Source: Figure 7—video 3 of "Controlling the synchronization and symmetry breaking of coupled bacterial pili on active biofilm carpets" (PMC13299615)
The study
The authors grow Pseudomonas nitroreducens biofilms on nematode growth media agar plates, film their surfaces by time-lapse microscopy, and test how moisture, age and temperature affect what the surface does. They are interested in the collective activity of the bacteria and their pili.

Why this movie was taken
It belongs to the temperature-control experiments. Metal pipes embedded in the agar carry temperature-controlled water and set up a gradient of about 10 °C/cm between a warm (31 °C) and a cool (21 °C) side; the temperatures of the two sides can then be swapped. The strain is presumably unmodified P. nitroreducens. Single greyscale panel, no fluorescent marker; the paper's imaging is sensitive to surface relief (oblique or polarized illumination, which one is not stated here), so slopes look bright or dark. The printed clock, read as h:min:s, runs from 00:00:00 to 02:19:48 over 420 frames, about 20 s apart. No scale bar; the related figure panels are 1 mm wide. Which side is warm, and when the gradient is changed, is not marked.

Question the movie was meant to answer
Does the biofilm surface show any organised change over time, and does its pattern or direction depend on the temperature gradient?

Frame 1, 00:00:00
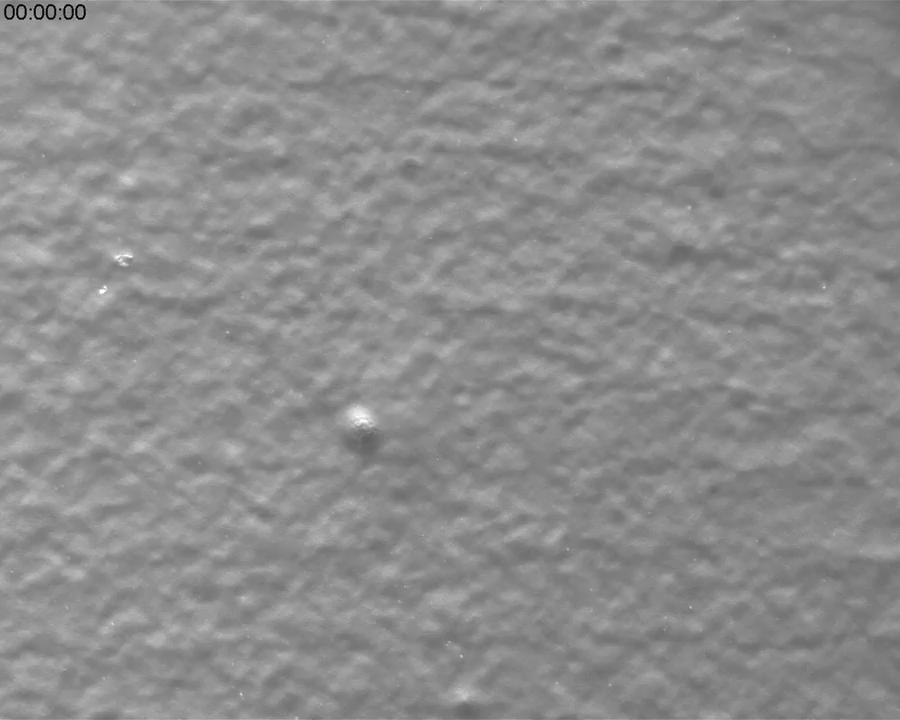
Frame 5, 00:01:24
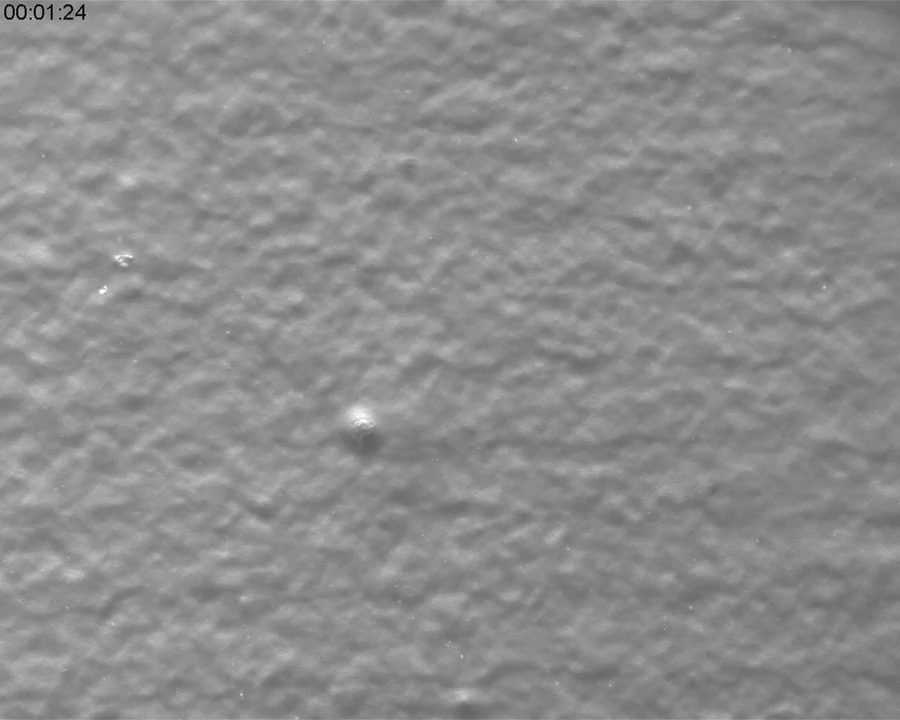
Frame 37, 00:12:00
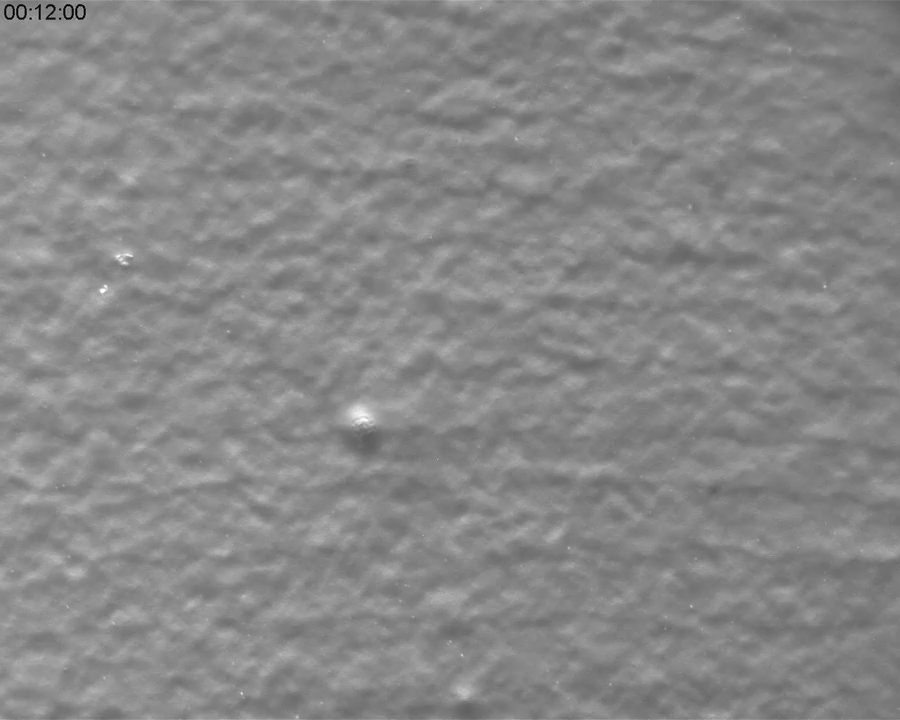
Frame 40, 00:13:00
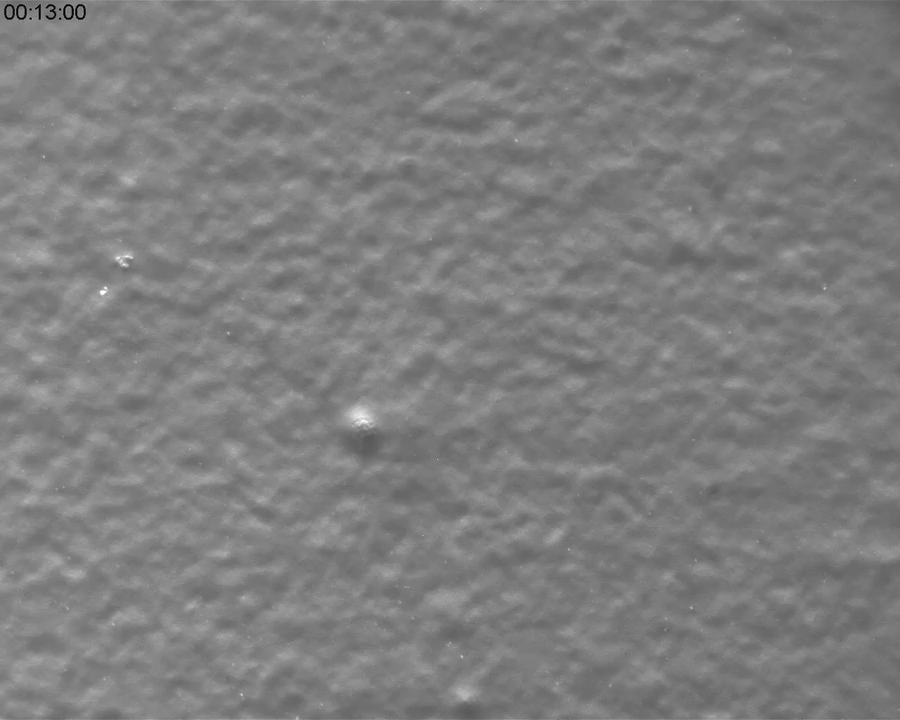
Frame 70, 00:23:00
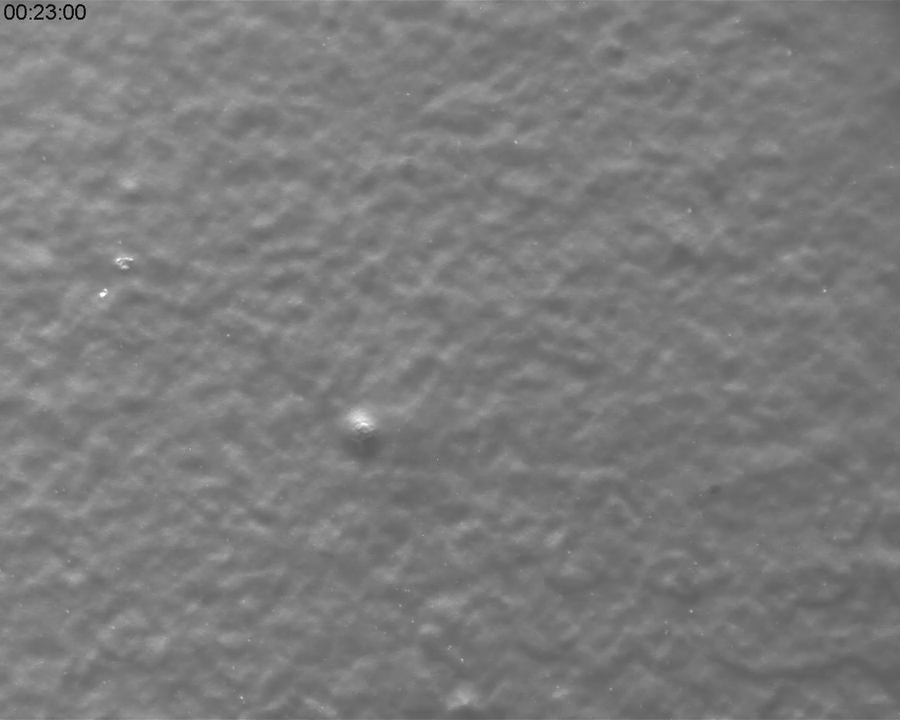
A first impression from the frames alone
Waves stop everywhere at once, then restart from the opposite edge with the pace difference inverted. Seen: straight fronts run from the dome's lit side to its shaded side until about 11:48, stop across the whole field within a frame or so, and flatten in place. After about 3 min of quiet, activity starts at the shaded edge and runs the other way to the end. Measured in the notes: the faster edge also switches, from lit (2.0 versus 3.2 min) to shaded (6.3 versus about 7.5 min). Inference: direction follows the local difference in pace, and one outside change, most simply a swap of warm and cool sides, reset both. The swap is not marked and the field dims at the same moment, so moisture remains a rival cause.

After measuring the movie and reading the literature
Biofilm waves freeze, restart in place, slowly reverse
In one movie, travelling waves on a bacterial film stopped across the whole view in about half a minute, began again minutes later in a pattern set by where they had frozen, and took about an hour to settle into running mostly the opposite way.

This is one event in one movie, with no temperature or humidity log, so what caused it is inferred.

The waves do stop everywhere together. Before 11:24, straight fronts sweep from the dome's lit side to its shaded side, and local period rises from 2.0 min at the top to 3.1 at the bottom. All three thirds slow in step and stand still by about 12:00. The 24, 24, 12 s frame rhythm continues and the front pattern stays in place, so a splice is very unlikely. The stranded fronts fade gradually, and dimming begins in the same step.

Firing returns first at the shaded edge, at about 15.4 to 16 min, and reaches the lit edge near 19 min. The edge pace is inverted: 6.6 min at the bottom, 7.9 at the top. The first reader's numbers hold.

The claim of an immediate reversal does not. In the first cycle 46-48% of moving front pixels go up in each third. The bottom third, already the faster, then runs mostly the old way (36-40% up) until about 37 min. Upward share reaches 0.8-0.9 only after about 87 min, when the pace difference has nearly gone. Slow capture by faster sources fits this (inference; principle in PMC7314552); a simple local rule does not.

The restart follows the frozen pattern. In 96 of 96 stripe segments the area just ahead of a frozen front fires before the area just behind the next; shifted patterns reach at most 84%. All six overlapping blocks exceed their own nulls, the bottom one narrowly. The lock falls from 0.89 to 0.39 to 0.19 min and is gone in the fourth cycle, and absent late, so fixed terrain is unlikely. Phase, refractoriness and leftover relief are not separated; the segments are not independent.

The paper states that exchanging warm and cool sides reverses propagation, and shows it in Fig 7c,d. I found no account of the arrest, transient or restart order. A simple exchange is probably not the whole cause: mid-field pace slows about threefold and recovers after some 90 min, as brightness rises. Temporary cooling of both sides, or moisture, may have contributed. None of three other movies shows a stop, but none contains a swap.

Arrest and resumption are known in cooled chemical oscillators (PMC6502391), and direction from pace is the source's own claim. What is left as new is the transient. Repeated swaps with logs, at fixed humidity, would test it.

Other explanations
1. Moisture or condensation (0.35 as a contributor, 0.1 as sole cause). For: dimming begins with the stop, and a second brightening (121.8 at 87 min to 128.2 at 100) accompanies a field-wide quickening from about 6 to 3.6 min, so brightness and pace change together twice. Dimming is graded across the field (0.92 top, 0.96 bottom at frame 38). Against: does not readily predict inverted edge pace; brightness is not a moisture gauge.
2. Both sides cold during the exchange, then slow rewarming (0.5 as part of the story). For: stop, threefold slowdown, slow recovery. Against: no log; recovery outlasts thermal diffusion over millimetres (inference).
3. Mechanical jolt (0.1). For: shift of about 0.7 half-res px at frames 35-37 and later drift. Against: cannot readily explain tens of minutes of inverted edge pace.
4. Splice, missing time or aliasing (<0.05). Against: unbroken rhythm, persistent pattern (correlation 0.92-0.98 over frames 39-44), displacement proportional to interval.
5. Spontaneous reversal (<0.05). Against: abrupt whole-field stop; 0 of 3 other movies.
6. For the restart order only: fixed landscape rather than memory. Against: later cycles show no such lock (0.05, 0.01, 0.08).

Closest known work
Nearest: PMC13299615, the source (opened): same reversal and same frequency-gradient explanation. Left as new: the whole-field arrest, measured local periods across it, the hour-long direction change, and the restart ordered by frozen fronts.
PMC6502391 (opened): cooled Belousov-Zhabotinsky droplets slow, and 'can be completely arrested yet resume after warming'. Same: cold arrest and resumption. Differs: chemical, no swapped gradient, no map of restart.
PMC7314552 (opened): in mitotic waves, sources compete until the fastest entrains the medium, with long transients. Same: principle. Differs: no temperature swap or arrest.
PMC4740389, PMC11053146 (listings only, not opened): frequency gradients and wave direction in gut and cortex models.
The P. aeruginosa spiral-wave paper cited by the source (Liu 2024a) was not found and not checked.

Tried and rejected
A check failed on a missing module; a check returned nothing and was rerun lighter. Plain autocorrelation locked onto period multiples (8.8, 9.6, 10.x min), replaced by a rectified, bounded search. The first restart map used a baseline still holding fading fronts; frame-to-frame activity replaced it. My earlier claim that each third was locked had no matching null; now run: 6 of 6 blocks exceed the largest of 200 shifted patterns (top 0.52 against 0.27; middle 0.95/0.65; bottom 1.30/1.18; left 0.92/0.65; centre 0.93/0.80; right 0.81/0.48), also with other thresholds and windows. The bottom margin is small and the nulls are high because near-straight stripes realign. The six blocks overlap and the 96 segments share about ten fronts, so neither count is of independent events. Maps from frames 30 and 34 lock nearly as well (0.80, 0.81) because the stripes are merely shifted; frames 10 and 20 give 0.20 and 0.34.

